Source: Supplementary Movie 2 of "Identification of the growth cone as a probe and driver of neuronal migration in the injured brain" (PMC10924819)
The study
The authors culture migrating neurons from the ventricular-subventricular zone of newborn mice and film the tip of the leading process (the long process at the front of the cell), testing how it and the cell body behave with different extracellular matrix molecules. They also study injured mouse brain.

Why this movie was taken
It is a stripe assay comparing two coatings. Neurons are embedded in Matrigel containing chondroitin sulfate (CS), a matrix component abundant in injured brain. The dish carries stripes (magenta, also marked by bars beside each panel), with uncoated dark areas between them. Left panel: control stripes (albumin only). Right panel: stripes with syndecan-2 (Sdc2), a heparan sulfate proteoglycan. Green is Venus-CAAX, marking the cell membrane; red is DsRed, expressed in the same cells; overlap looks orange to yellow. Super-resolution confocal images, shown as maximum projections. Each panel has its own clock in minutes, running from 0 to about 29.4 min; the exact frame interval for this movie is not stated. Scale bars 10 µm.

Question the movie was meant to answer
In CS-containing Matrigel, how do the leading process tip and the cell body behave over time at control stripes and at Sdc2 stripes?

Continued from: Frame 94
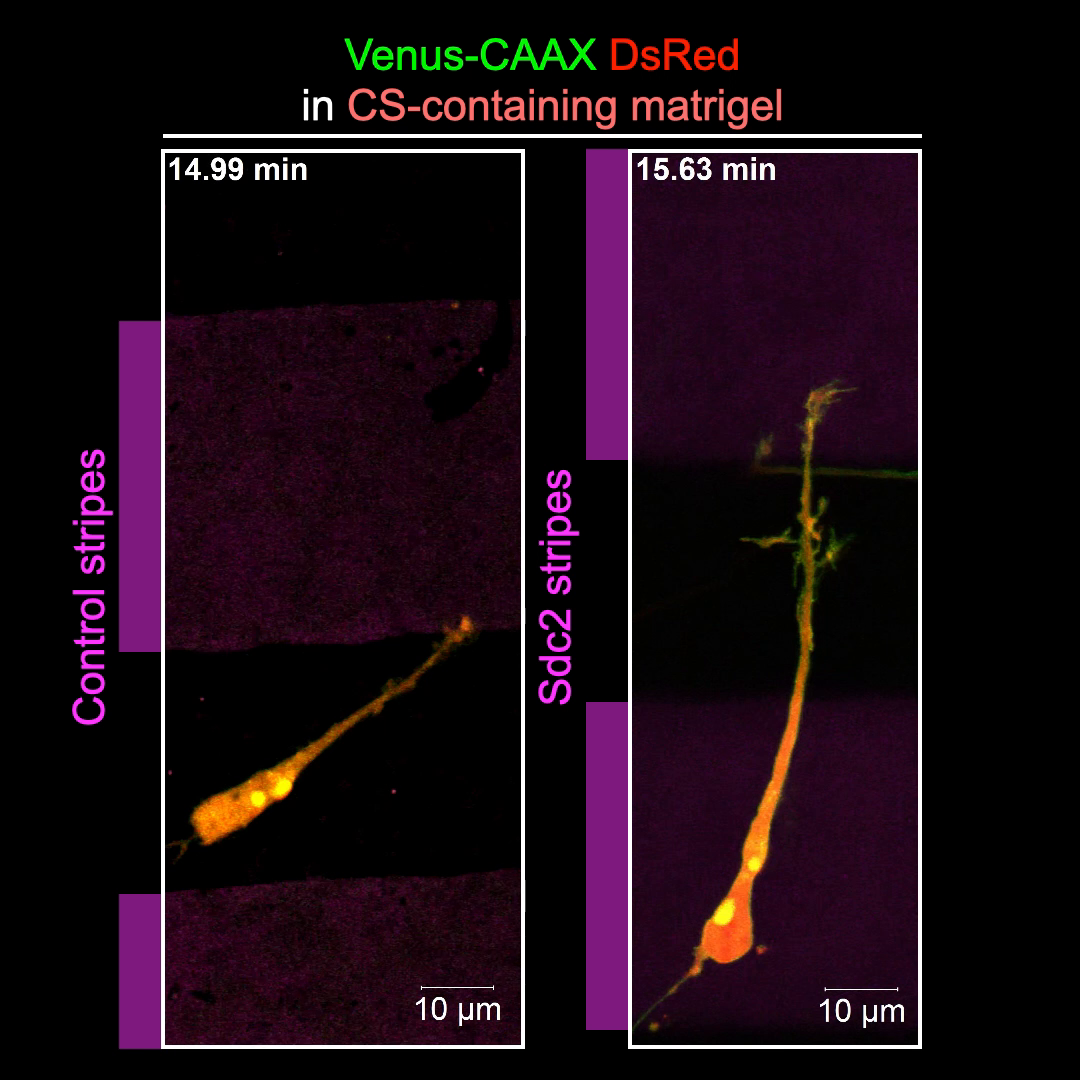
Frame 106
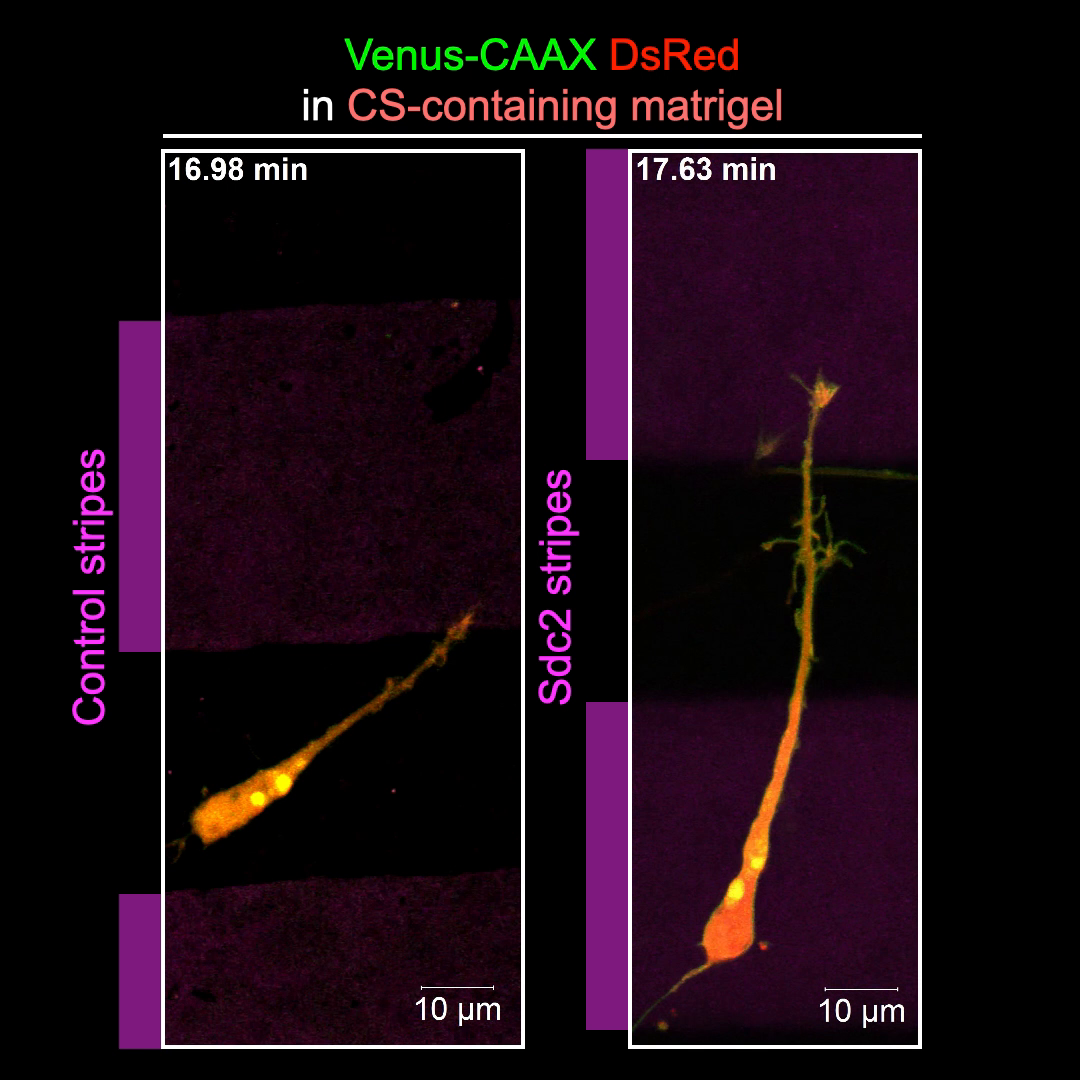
The Sdc2 neuron continues loading its front before moving its rear. The rear Venus-CAAX-rich body leaves the soma's flank and travels about 3 to 3.5 µm into the neck, fastest in the last half minute, while the front body gains only about half a micrometre. Their spacing falls from nearly 8 to under 5 µm, so the cell is drawing one up toward the other, perhaps by microtubule motors or actomyosin flow. The soma becomes a teardrop and the thickened base of its trailing process disappears, probably absorbed under forward tension. Its rear edge hardly advances, so translocation remains incomplete.

The tip reopens into a compact, DsRed-rich fan with little new reach on Sdc2. Finer, longer filopodia grow over the gap, so exploration continues during internal transport.

The control tip splays briefly, then sharpens and pushes 1 to 2 µm farther onto albumin, so the control stripe does not bar entry. Its soma still does not step; whether this small advance lasts is unclear.

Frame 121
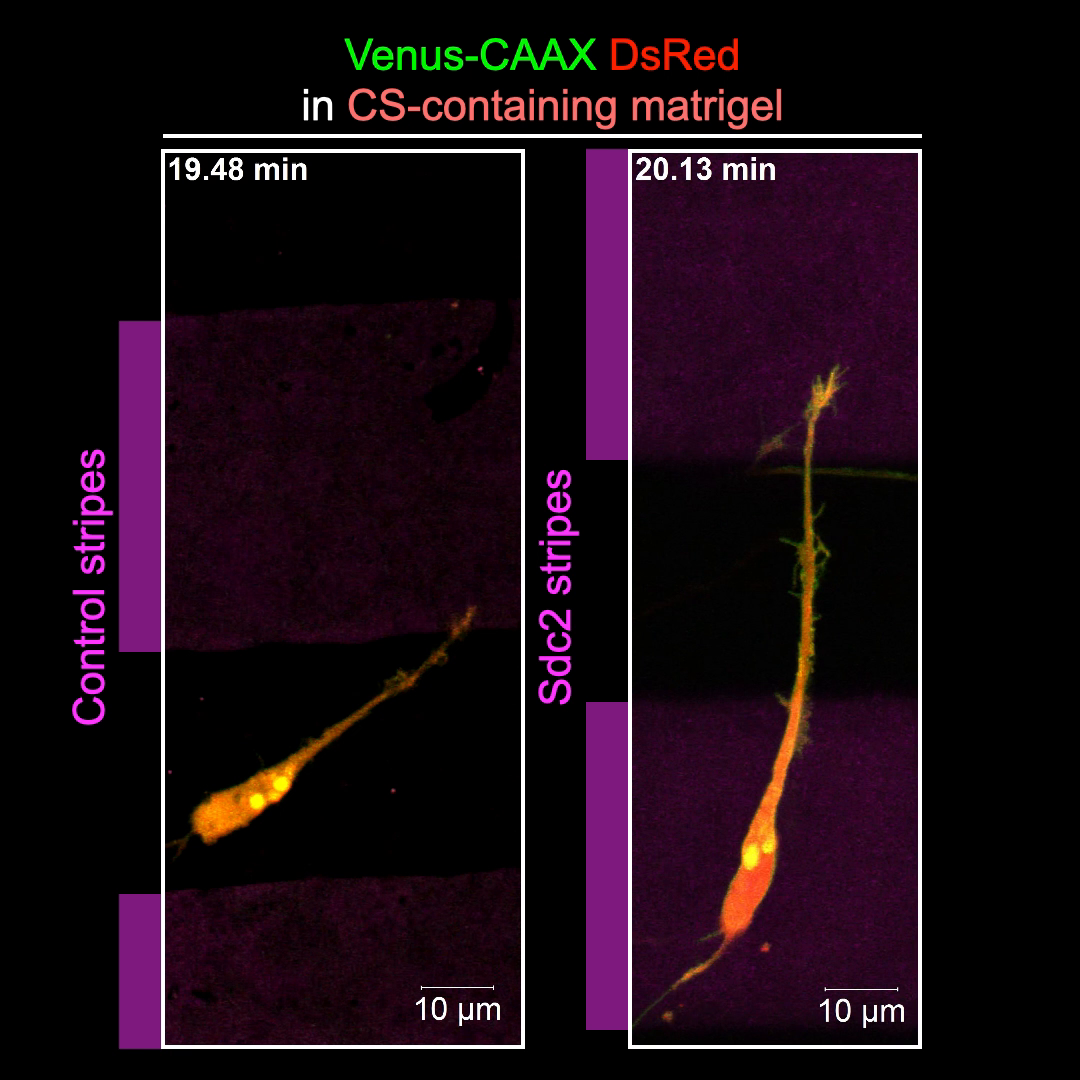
The Sdc2 neuron is now moving its cell body, the first clear somal advance in this movie. Its rear edge starts forward within the first half minute, covers roughly 0.5 to 1 µm in each half minute, and moves fastest at the end, about 4 µm in all, as the teardrop squeezes into a spindle and its bulk enters the swelling. The DsRed-rich bulk probably contains the nucleus, though nothing marks it. Rear actomyosin contraction and forward pulling by microtubules are both proposed for migrating interneurons (PMC7642122), and either could drive this; the narrowing rear and a thickened stretch left along the trailing process fit contraction and drag. The rear Venus-CAAX-rich body advances about 5 µm and the front one about 2.5 µm, so they now lie almost side by side.

The tip lengthens its fan by only about 1 µm on Sdc2, so the soma is catching up with an established front. Branches over the gap shrink, while fine protrusions sprout along the shaft near the lower stripe border. The growth cone-like end of the process at the upper border, probably another cell's, turns toward this neuron, and a fine filopodium from it appears to reach the shaft over Sdc2.

The control tip keeps its small foothold on albumin without extending, and its soma stays put.

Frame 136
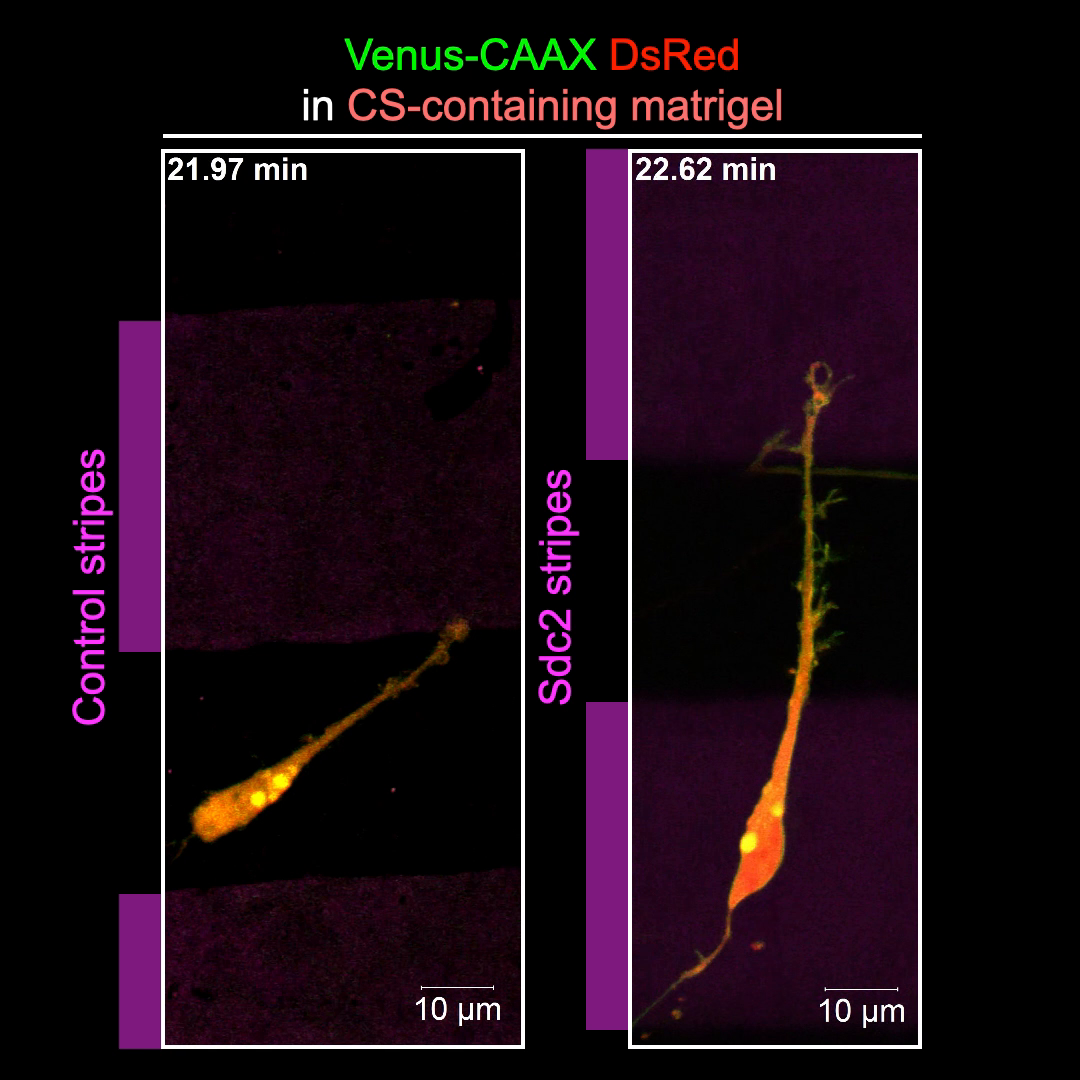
The Sdc2 neuron continues its somal step, then brakes. Its rear edge gains another 5 µm or so, about half of it in the first half minute, the fastest spell of the step, then slows over the next minute and nearly stops after about 21.6 min, as expected if a brief contractile pulse is ending or tension is being relieved. The DsRed-rich bulk, probably containing the nucleus, pushes past the rear Venus-CAAX-rich body. That body stalls at the flank after nearly 2 µm, while the front body moves about 5 µm toward the process and their spacing doubles to roughly 6 µm. The bodies' earlier convergence was therefore temporary. The trailing process draws into a thin tether while its thickened stretch stays put, suggesting a rear still anchored to the matrix.

From about 21 min the shaft puts out a short protrusion over Sdc2 that meets the neighbouring process's growth cone-like end, and the two stay linked. If they truly touch, which a projection cannot prove, a cell contact as well as the coating could now anchor this front. The tip curls into a loop with no net gain on Sdc2. Protrusions on the shaft over the lower Sdc2 stripe disappear, while fine filopodia multiply over the gap.

The control tip blunts and loses about 2 µm, so its small advance onto albumin did not last. Its soma remains stationary.

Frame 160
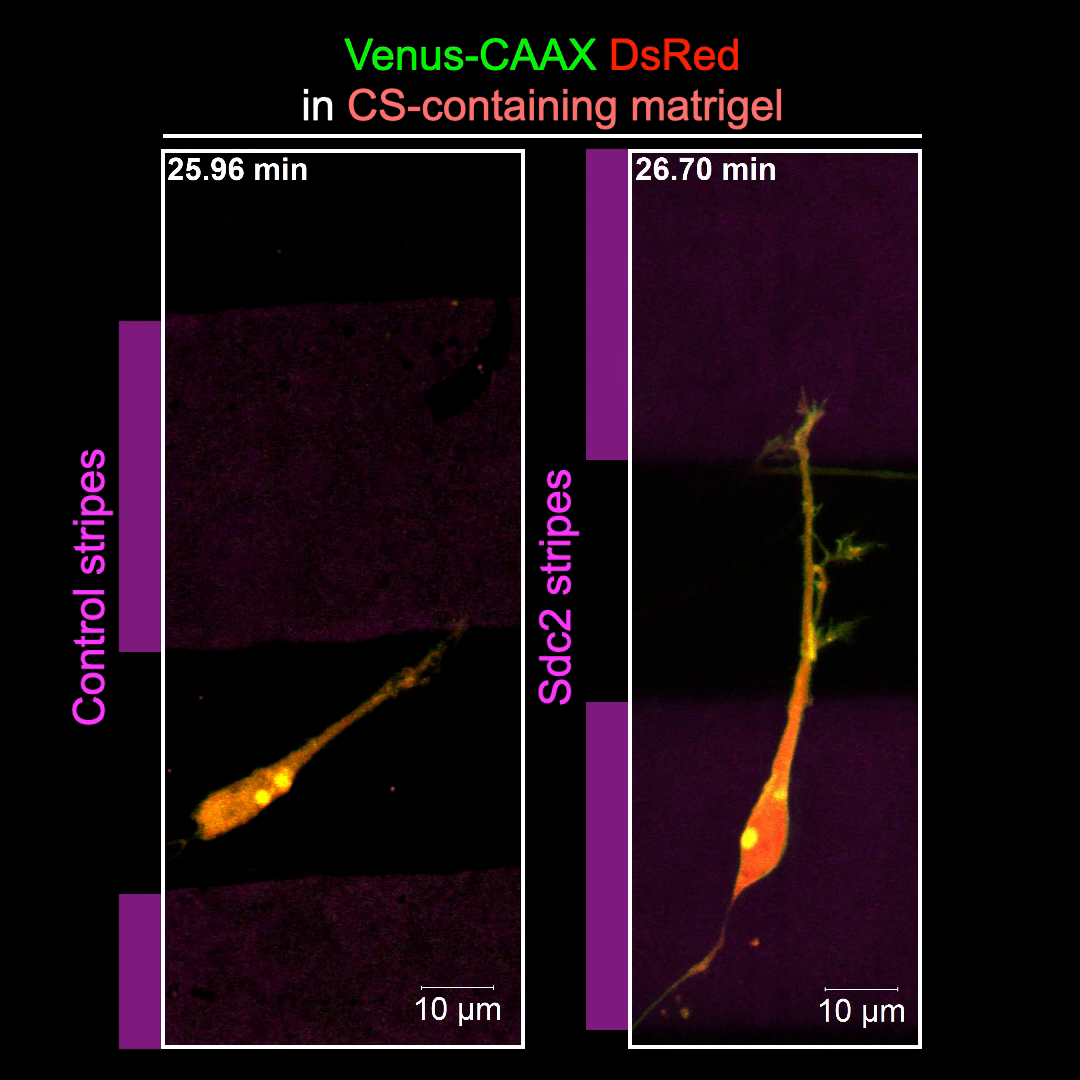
The Sdc2 neuron has all but finished its somal step and is shifting protrusive activity from its tip to its shaft. The soma creeps rather than surges: its rear edge gains only about 2 µm in four minutes, which fits the pulse having ended. The front Venus-CAAX-rich body drifts about 2 µm ahead while the rear one barely moves, so their transport remains partly independent of the soma. The thickened stretch of trailing process holds its place as the tether thins.

The tip uncurls its loop, then withdraws roughly 4 µm, mostly between 23 and 25 min, before reopening as a small fan. It still holds Sdc2, but its foothold is not fixed. As the tip thins, the shaft just inside the stripe bends and broadens toward the neighbouring growth cone-like end, to which it stays linked. Meanwhile filopodia over the gap consolidate into two longer, DsRed-containing branches and a looped strand beside the shaft. Cytoplasm or actin may be redistributing from tip to contact site and branches, though parallel, unrelated changes are possible.

The control tip stretches once more, about 3 to 4 µm onto albumin near 22.5 to 23 min, then thins to a faint point at the border as its bulk collects several micrometres behind, in the gap. Its foothold is therefore transient, and its soma again does not step.

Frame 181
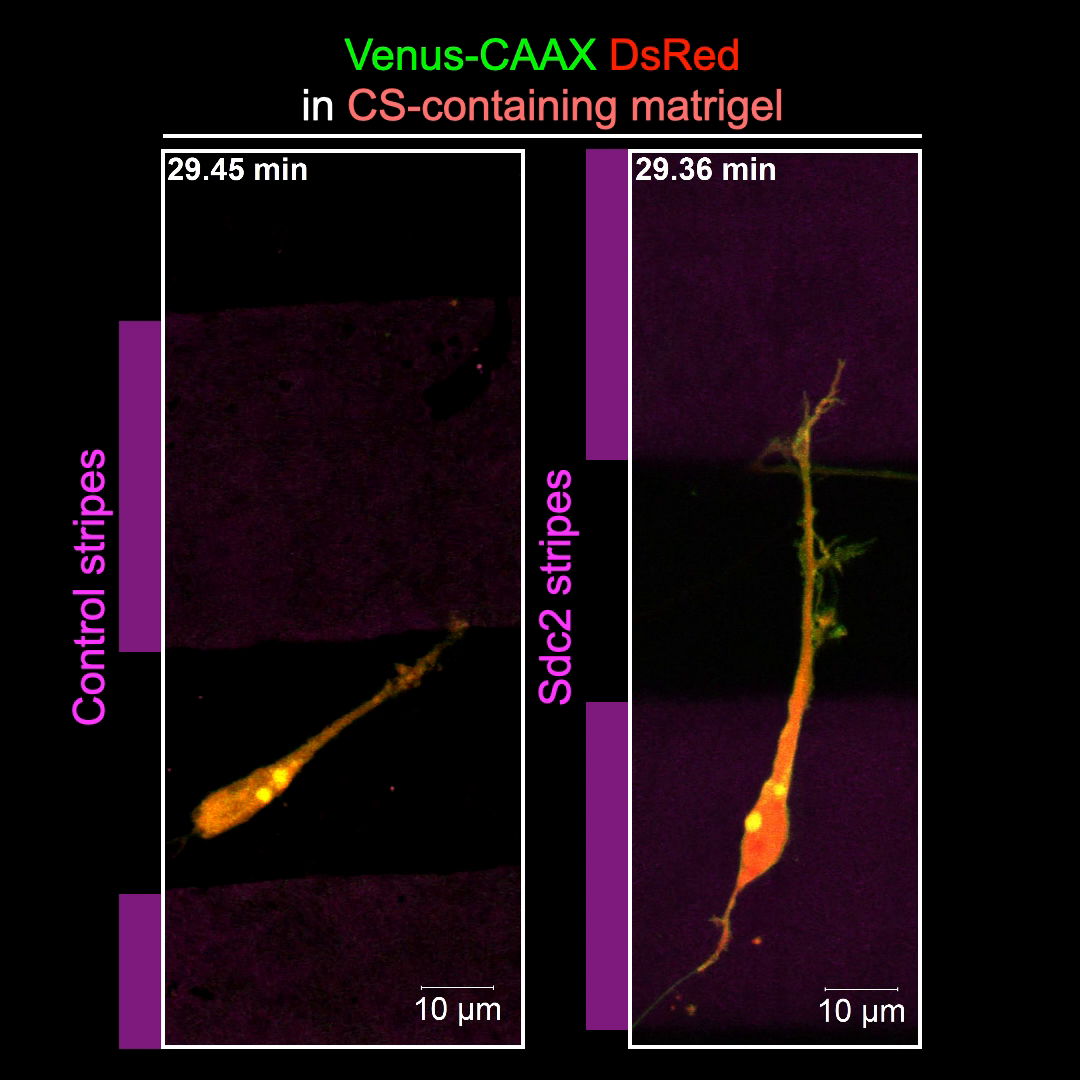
The Sdc2 neuron re-extends its front while its rear begins to follow. The tip, which had withdrawn, regains about 4 to 5 µm on Sdc2 with hesitations: of two competing filopodia one shortens and the other lengthens, giving a slender, angled process rather than a broad fan, so it is probing again, perhaps with bundled actin. The shaft's broadened base stays joined to the neighbouring growth cone-like end. The gap branches persist, the one nearer the soma curling into a compact tuft.

The rear Venus-CAAX-rich body resumes its advance, about 2 µm against under 1 µm for the front one, closing their spacing again. The soma's rear edge gains less than 1 µm. Behind it, the thin tether fills with DsRed and sprouts a short side branch, while the thickened stretch slides slightly forward. The rear anchorage is probably loosening, letting cytoplasm return to the soma.

The control tip regains a small, faint knob at the albumin border, with most of its bulk still gathered behind it in the gap, and its soma never steps. In this pair, only the Sdc2 neuron combines a lasting, fluctuating foothold with somal translocation. One cell per condition, with an apparent neighbour contact only on the Sdc2 side, cannot prove that Sdc2 is the cause.

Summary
Both cells are newborn neurons that, as known from other work, migrate by extending a leading process and then drawing the soma forward. The Sdc2 neuron showed this sequence. Its tip, with one faint filopodium about 3.5 µm onto the stripe at 0 min, spread into a filopodial fan by 6.57 min and reached about 10 µm farther by 20.13 min, through repeated folding and reopening. From about 11.6 to 17.6 min, the Venus-CAAX-rich bodies moved into the swelling and neck ahead of the soma. The soma then narrowed and advanced, its rear edge covering about 8 of the roughly 14 µm it gained overall between 17.6 and 21.6 min, fastest just after 20.13 min. Rear contraction, forward pulling or both probably drove this. From about 21 min its shaft was linked to another growth cone-like end, probably a neighbour's. After the surge the tip withdrew about 4 µm and regained it by 29.36 min, while branches persisted over the gap. The control tip reached about 3 µm onto albumin at the start and never held more: it shrank over the first 6 min, rebuilt between about 8 and 16 min, made brief extensions, the last near 22.5 to 23 min, then faded as its bulk gathered behind the border. Its soma never stepped.

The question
The movie answers partly. In CS-containing Matrigel, the control tip stays small near the albumin border with no lasting gain, and its soma creeps by no more than a micrometre or so (0 to 29.45 min). The Sdc2 tip crosses onto the stripe, spreads and keeps a fluctuating foothold (6.57 to 29.36 min), and its soma translocates (from about 18 min). The behavioural contrast is clear, but its cause is not. There is one cell per condition, and the two differ from the start: the Sdc2 neuron has a longer process, its soma already rests on Sdc2, and another process crosses its tip at the border, whereas the control soma lies on uncoated substrate with no labelled neighbour. The late neighbour contact could help anchor the Sdc2 front, but the fan and the start of the somal step came before the visible link. Either cell may also have been at a different phase of its migration cycle.

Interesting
The Venus-CAAX-rich bodies move ahead of the soma one after the other, converge by 20.13 min, then separate as the soma advances. They could be Golgi, endosomes or lysosomes moved by separate motors. In other migrating neurons the Golgi moves into the leading process before the soma follows (PMC4289176). I am confident of the movement and unsure of the identity. Organelle and centrosome markers, with dynein or myosin II inhibition, would test this.

Branches regrow over the uncoated gap while an older side branch over Sdc2 is resorbed. Competition within the cell may therefore outweigh local substrate. My confidence is moderate, from one cell, and projections cannot confirm substrate contact. Counting filopodial lifetimes on and off Sdc2 in many cells, and ablating the main tip, would test it.

A thickened stretch of trailing process stays in place during the surge and slides forward only near the end, suggesting a rear anchor that releases late. I am fairly sure of the delay, but the anchor is a guess. Imaging adhesion markers and cutting the tether by laser would show whether it holds the soma back.

